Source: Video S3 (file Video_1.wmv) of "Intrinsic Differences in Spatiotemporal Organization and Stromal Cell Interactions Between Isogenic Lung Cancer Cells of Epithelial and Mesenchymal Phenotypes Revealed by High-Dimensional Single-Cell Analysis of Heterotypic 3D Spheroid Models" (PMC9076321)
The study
The authors set up 3D cultures of human non-small cell lung cancer cells, sensitive or resistant to EGFR inhibitors, alone or with fibroblasts, and test how cancer cell phenotype and fibroblasts affect the cultures.

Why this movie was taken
It is part of the live-imaging description of aggregation in culture. Green: GFP in ER3 cells, an erlotinib-resistant clone of HCC827. Red: dsRed in SV80 human lung fibroblasts. The standard protocol seeds 3,000 cancer cells and 6,000 fibroblasts per round-bottom ultra-low attachment well and then centrifuges the plate. No drug treatment is stated for this movie. One panel, IncuCyte, 4x objective, one image every 2 h; printed clock from day 0, 0:00 to day 1, 0:00. Scale bar 800 µm; field 4.25 x 3.17 mm.

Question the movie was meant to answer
How do the two cell types arrange themselves over the first day when cultured together, and on what time scale?

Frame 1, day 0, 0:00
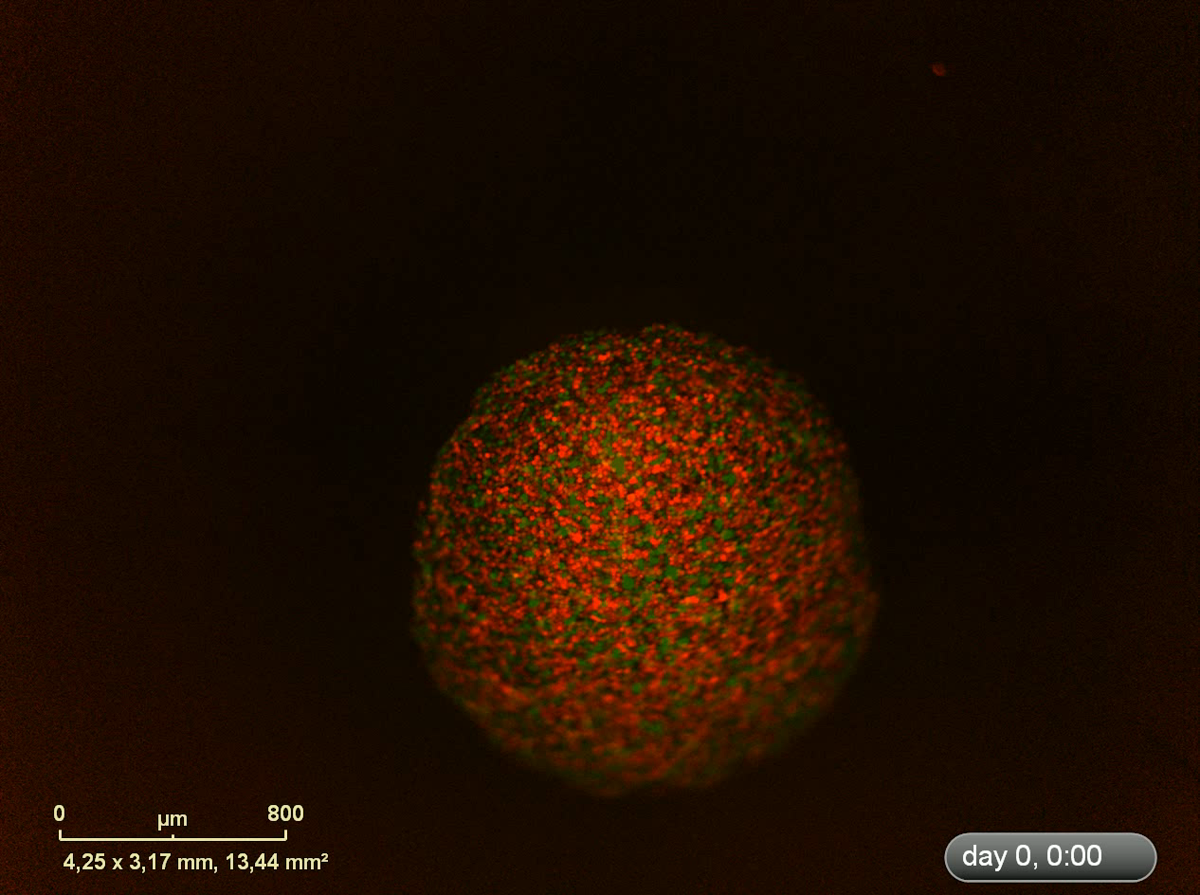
The system is a two-cell-type model of a lung tumour: erlotinib-resistant ER3 cancer cells carrying GFP, and SV80 lung fibroblasts carrying dsRed. In an ultra-low attachment well the cells cannot spread on the plastic, so they can hold only on to each other and to any matrix they secrete. In such cultures generally, cadherins and integrin-matrix links join neighbours, and actomyosin contraction then pulls the loose sheet into a compact body. Fibroblasts are usually strongly contractile. When two cell types differ in adhesion or cortical tension they can also sort, the more cohesive type tending to take the core, although in other cancer-fibroblast spheroids the fibroblasts either gather centrally or stay fully mixed (PMC13684131). The movie tests whether these two compact together, separate or stay mixed, and how fast.

At time zero the cells have been gathered but not organised. They form a roughly circular disc about 1.6 mm across, with dsRed and GFP cells interspersed as single cells or small clusters. The mix is not perfectly even: ER3 cells are somewhat over-represented around the centre, where GFP relative to dsRed is roughly 1.3 to 1.5 times its value farther out. If the standard 9,000 cells were seeded, the area gives each about 220 µm², so the disc is probably only one or a few cells thick, laid down by centrifugation. The fairly even outline probably reflects the curved well floor rather than tissue tension. Blur along one side probably comes from cells lying higher on that curve.

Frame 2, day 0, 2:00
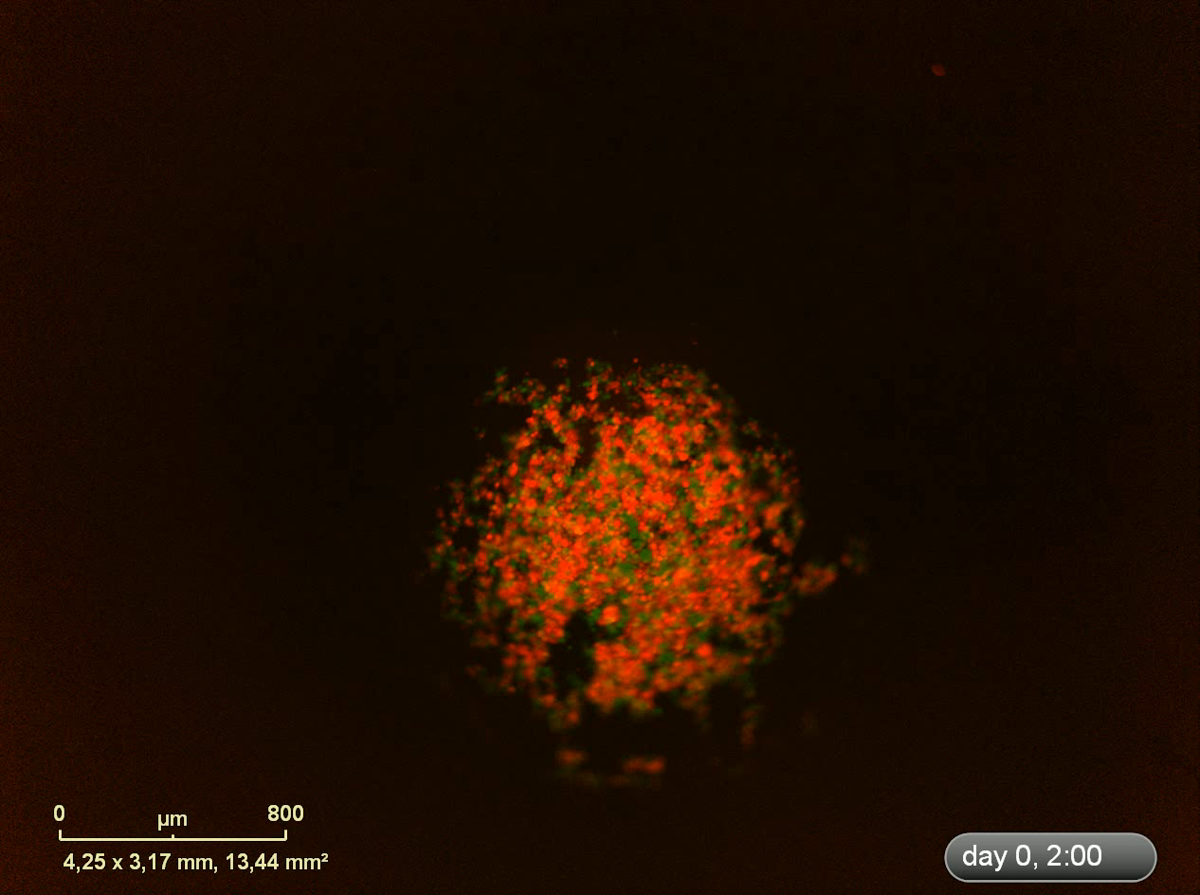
The cells have begun to hold on to one another and pull, so the loose layer is drawing itself into a thicker, patchy aggregate. In two hours the main body shrinks from about 1.6 to 1.2 mm across, losing a little over 40% of its footprint. Its rim moves in about 200 µm, probably because small contractions add up across many linked cells.

The once even sheet has torn into clumps and strands, with a hole some 200 µm wide and a ragged fringe. This suggests local contraction outrunning weak, uneven adhesion. Cells merely sliding down the curved floor should close gaps, though sliding or a disturbance may contribute. A few clusters remain stranded near the old rim, apparently not tethered to the rest.

The stronger dsRed signal probably reflects fibroblasts stacking and clumping rather than new expression. ER3 cells remain interspersed from fringe to centre, so compaction is preceding any clear sorting. The fibroblasts probably do most of the pulling: in the paper's companion movies SV80 cells alone lose over half their footprint in the first two hours, without such holes, while ER3 cells alone hardly shrink. Interspersed ER3 cells may therefore be the weak links where the sheet tears, though this mixed culture cannot prove it.

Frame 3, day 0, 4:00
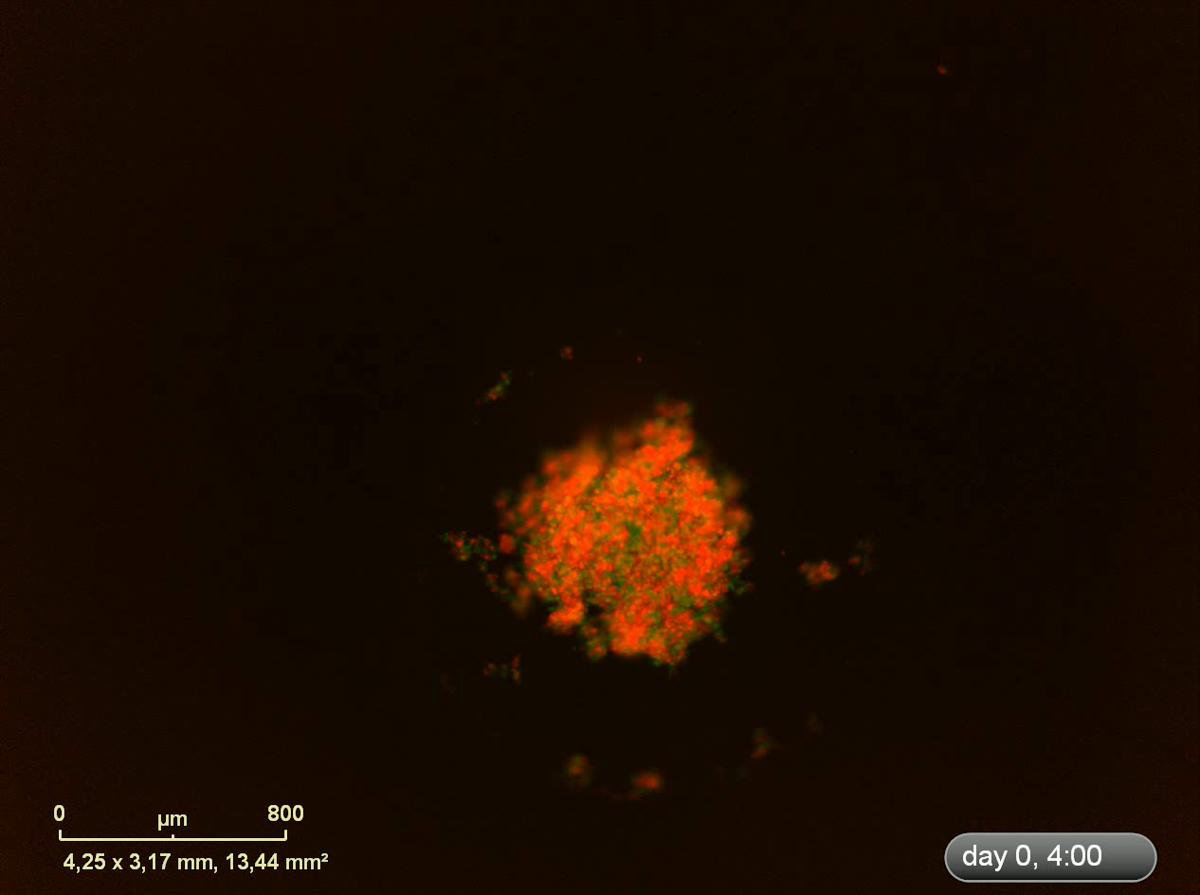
The aggregate is now pulling together as one connected body. The main mass narrows from about 1.2 to 0.85 mm, losing about 45% of its footprint, and its rim moves in about 150 µm, somewhat slower than in the first two hours although the fractional loss is much the same. If most of the 9,000 cells are in it, each has only about 60 µm² of footprint, so they must be stacked several deep. The blurred edge lobes fit a margin lifting or folding inward.

The large hole has shrunk to a notch, so new contacts are probably joining the torn strands and carrying tension across the mass. Detached clusters stay near the old rim, and two become rounder where they lie. This weakens passive sliding as the main cause and favours contraction through cell contacts.

Some stragglers carry both markers. Within the body, ER3 cells remain among fibroblasts, with GFP-rich patches near the centre and at the edge, so there is still no clear sorting, though overlying dsRed may hide some GFP.

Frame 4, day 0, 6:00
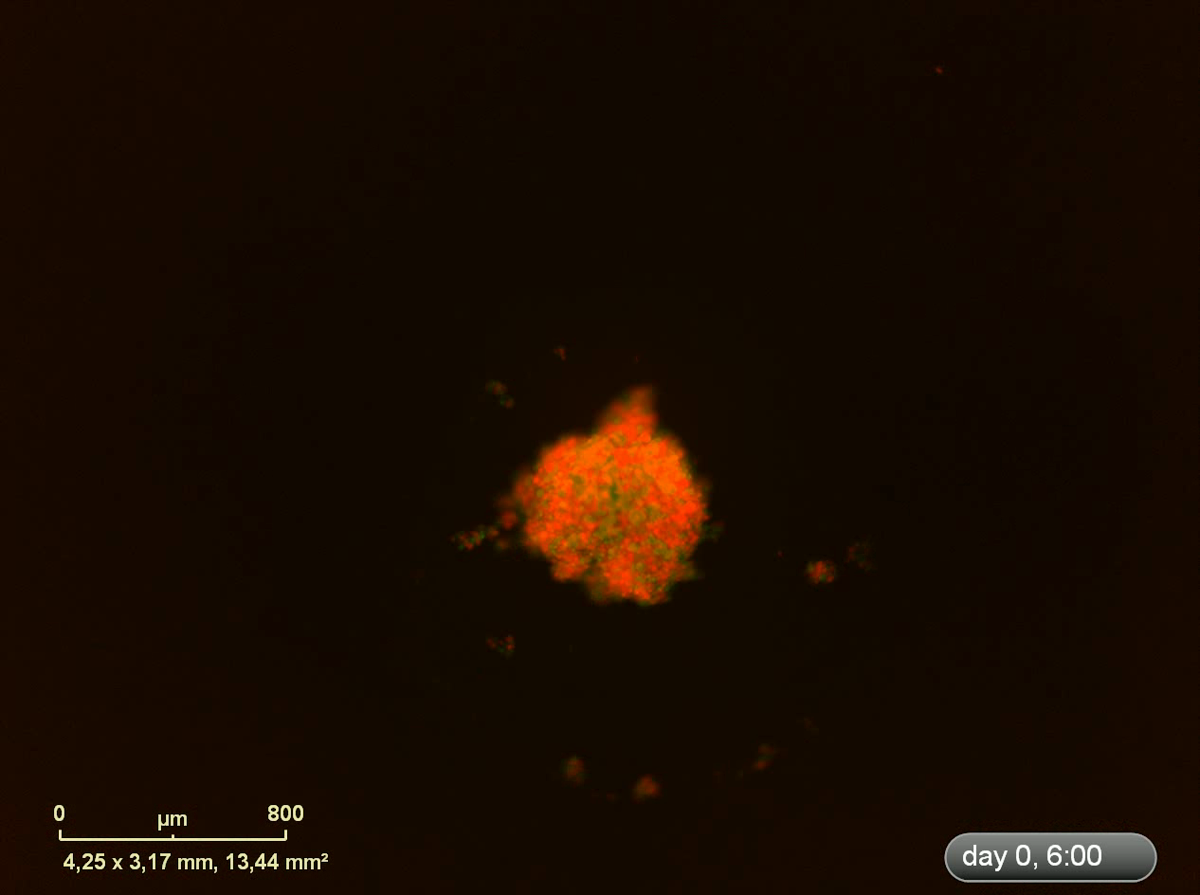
The aggregate is still contracting as one body, and its surface is now smoothing as cells bind into a common mass. The main body narrows from about 0.85 to 0.68 mm, losing about a third of its footprint, and the rim moves in only about 80 µm on average. That slower pace is expected as the cells stack and resist further packing.

Contraction is uneven, and the body also moves as a unit. The lower margin retreats over 200 µm and the body's centre shifts roughly 130 µm, while the detached clusters beyond the rim hardly move, so this is not a shift of the whole well. Tension or anchorage probably differs around the body, or it slides on the curved floor. The upper lobe is carried about 50 µm outward with the body, yet its tip ends closer to the body's centre and its flanks have withdrawn, so it looks more like a lagging fold than outgrowth. The lower notch has nearly closed.

One stranded strand gathers into two small clumps, so local contraction also works in isolated groups. A GFP-rich patch persists at the centre. ER3 cells were already over-represented at the middle of the seeded disc, so this patch is more simply the compressed remnant of that uneven start than early sorting. Fewer ER3 cells show at the rim, but thicker fibroblast overlay could hide GFP there.

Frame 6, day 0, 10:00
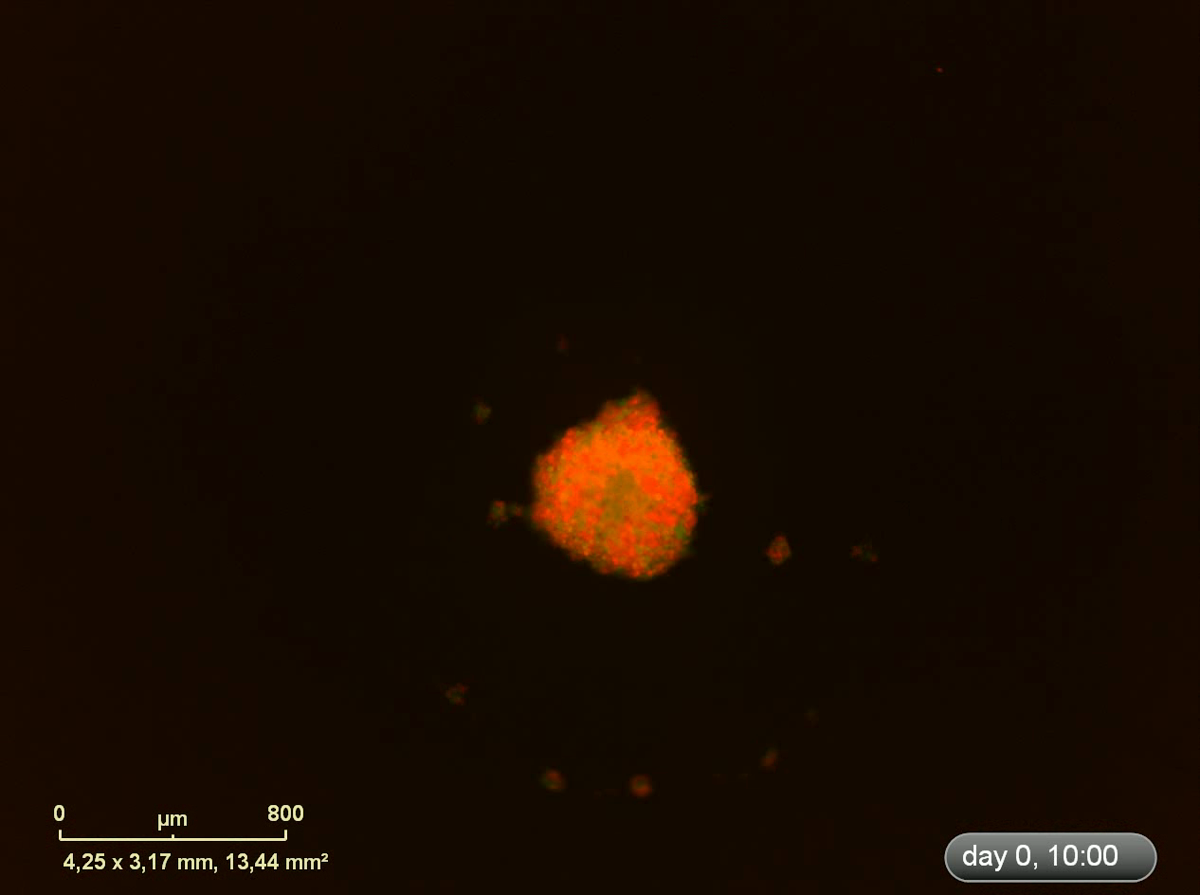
The aggregate has passed from rapid gathering to slow consolidation. Its footprint falls only about a fifth in four hours and most margins retreat tens of micrometres, mainly in the first two. With cells already stacked, resistance to packing probably now nearly balances contraction.

Cells in the lower and left lobes join the body, leaving a smoother edge, as expected when contacts mature and surface tension builds. The upper projection broadens and blends in at its base while its tip barely moves, so it remains a lagging fold. A clump beside the left margin stays joined by a thin cellular bridge. Untethered clusters shift in different directions, one inward and another outward, which suggests fluid drift rather than directed attraction.

The central patch becomes a smoother zone, roughly 100 µm across, where dsRed is about a fifth weaker than around it but GFP is at least as strong. A shallow pit or thin spot should dim both markers, so the zone is probably relatively rich in ER3 cells, though GFP near its display ceiling leaves some doubt. It sits where the GFP-rich patch has been since seeding, and ER3 cells remain visible at the rim, so active core sorting is not needed to explain it.

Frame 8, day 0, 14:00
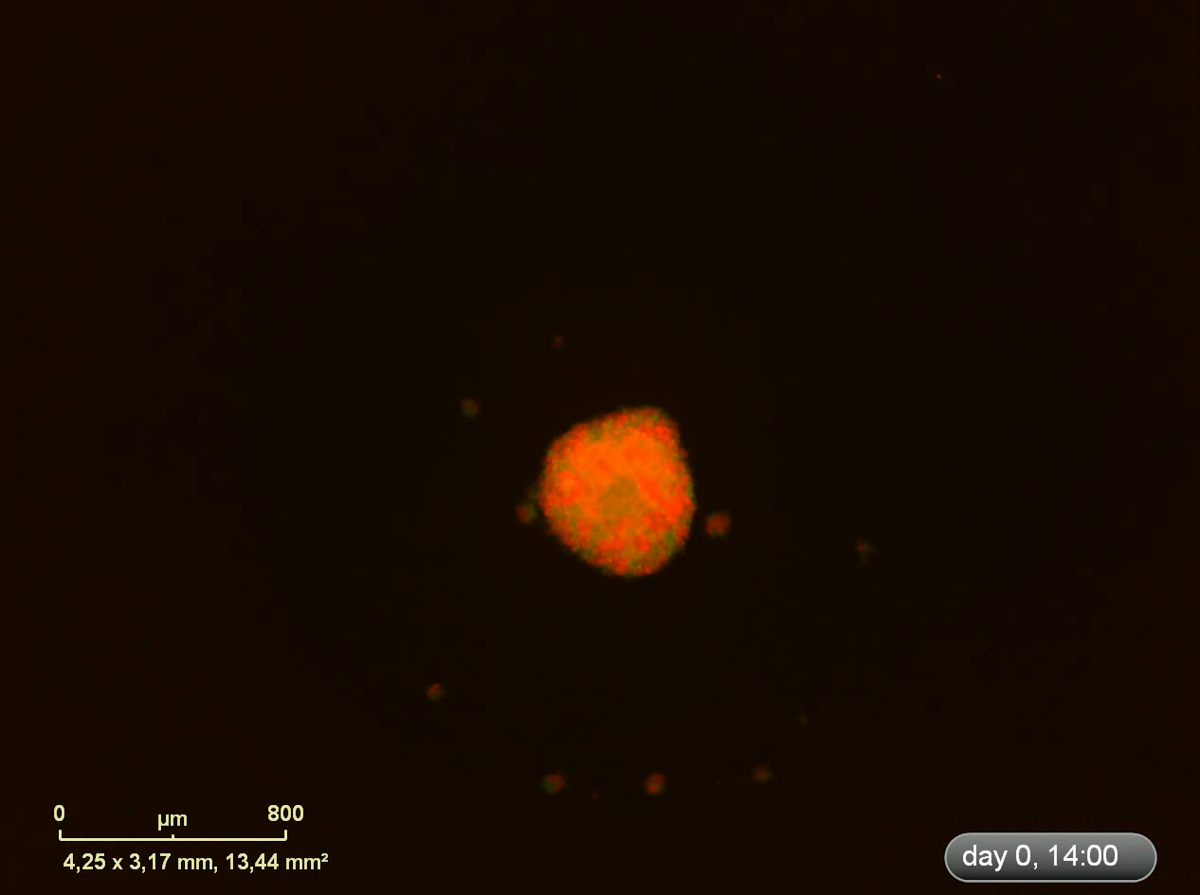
The aggregate is now rounding up more than shrinking: its footprint falls only about a tenth in four hours. The upper projection, which had lagged, blunts into a broad shoulder as its tip retreats about 60 µm, mostly in the last two hours. This supports a fold being drawn in, probably by tension along a continuous cell surface.

The bridged clump beside the left margin stays out for two hours, then moves roughly 120 µm inward to lie against the body. A shortening bridge fits this, although none was measured directly pulling. On the opposite side, a small cluster rounds up and travels over 200 µm to sit just outside the body. It could have an unresolved tether or be sliding or drifting; other clusters move outward, so there is no general attraction.

Individual fibroblasts become harder to distinguish inside the body, consistent with denser packing. The central zone of weaker dsRed persists, and ER3 patches remain along the rim, so the types still look mixed at the visible surface.

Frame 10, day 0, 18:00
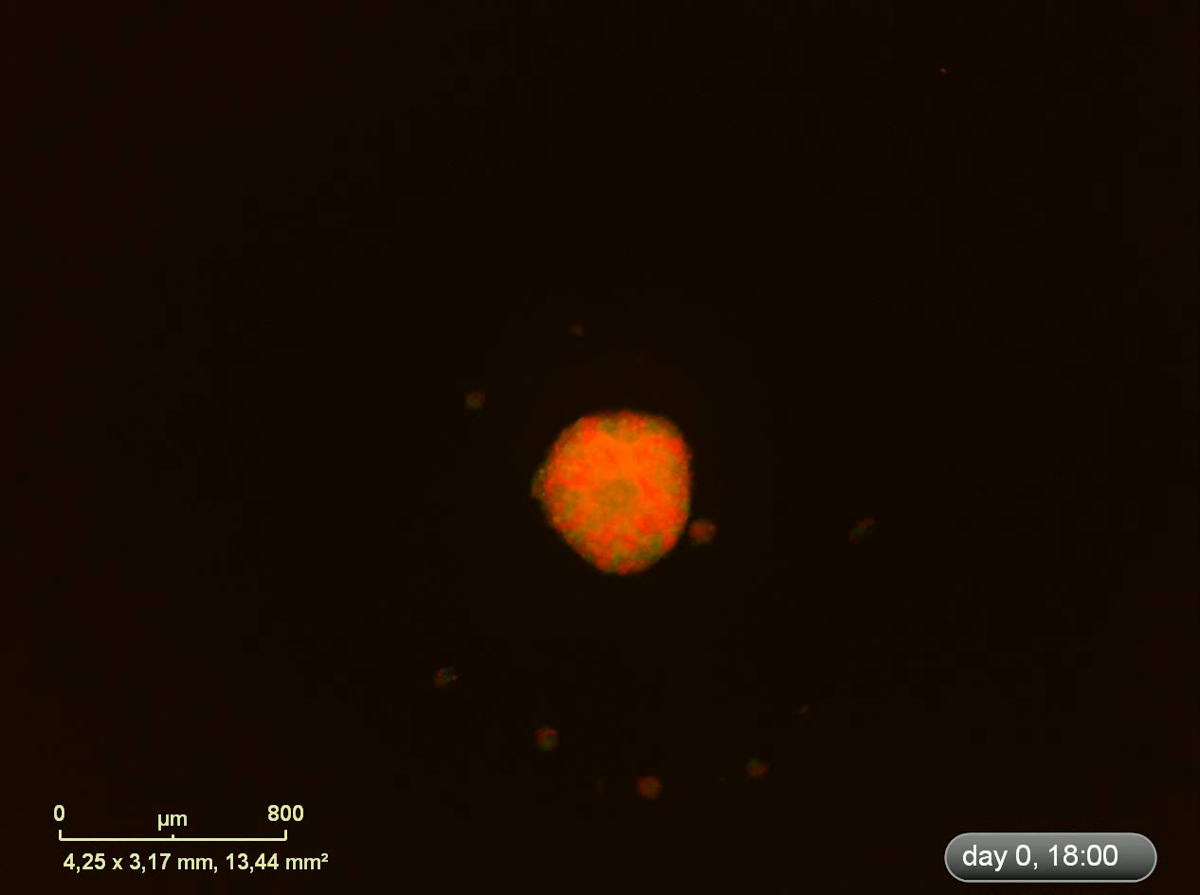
The aggregate is now close to a settled size, so most of the remaining change is reshaping and the absorption of neighbours. Its footprint falls by only a few percent in four hours. The upper shoulder flattens while the adjacent upper-left flank fills out, as expected if surface tension slowly redistributes cells within an already packed body.

The clump beside the left margin goes from a separate bead to a low, GFP-rich cap along the edge. Its cells have apparently built enough contacts to spread onto the body, though they have not mixed in. The cluster on the opposite side closes its gap within two hours but then stays round at the surface. Touching is therefore not enough for rapid fusion, perhaps because adhesion across the new contact is still weak.

One outlying cluster moves about 160 µm inward, but others drift only slightly or outward, so general attraction remains unsupported. The weak-dsRed central zone persists, and ER3 patches still dot the rim, so there is no clear sorting.

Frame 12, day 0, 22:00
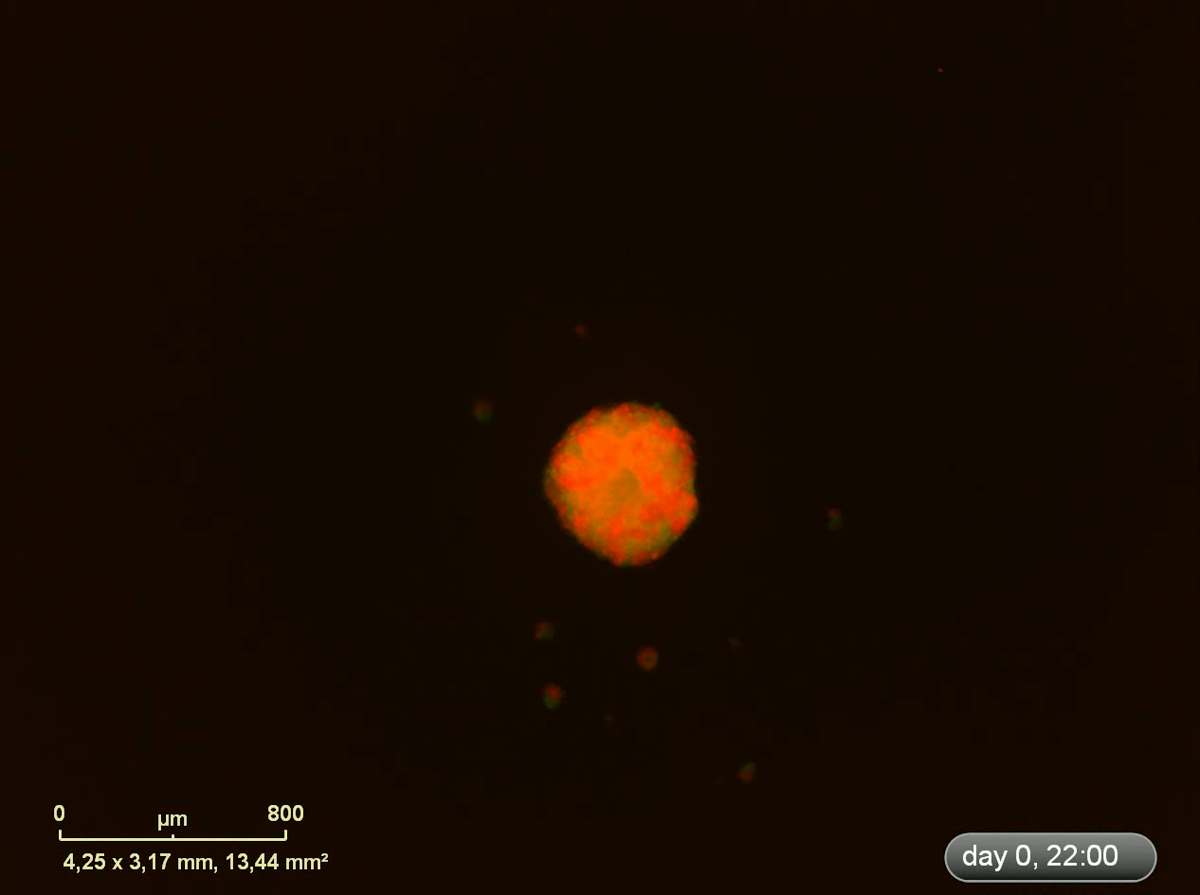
The aggregate is now fusing with neighbours while its overall size holds: the body stays about 550 µm across, so shrinkage has all but stopped. The round cluster that was touching one side becomes a broad bump within two hours, then flattens into a low, dsRed-rich shoulder. Its cells have probably strengthened the new junctions enough for tension to draw the two surfaces together, so the earlier resistance to fusion was only a delay of a few hours. The GFP-rich cap opposite also flattens into the outline.

Several untethered clusters now move inward. The largest shift, if it is the same cluster, is about 400 µm in two hours, yet a nearby one barely moves. That is fast for cell crawling, especially on a non-adhesive surface, so sliding down the curved floor or local fluid flow is likelier than attraction.

The central weak-dsRed zone and rim ER3 patches persist, with no clear sorting.

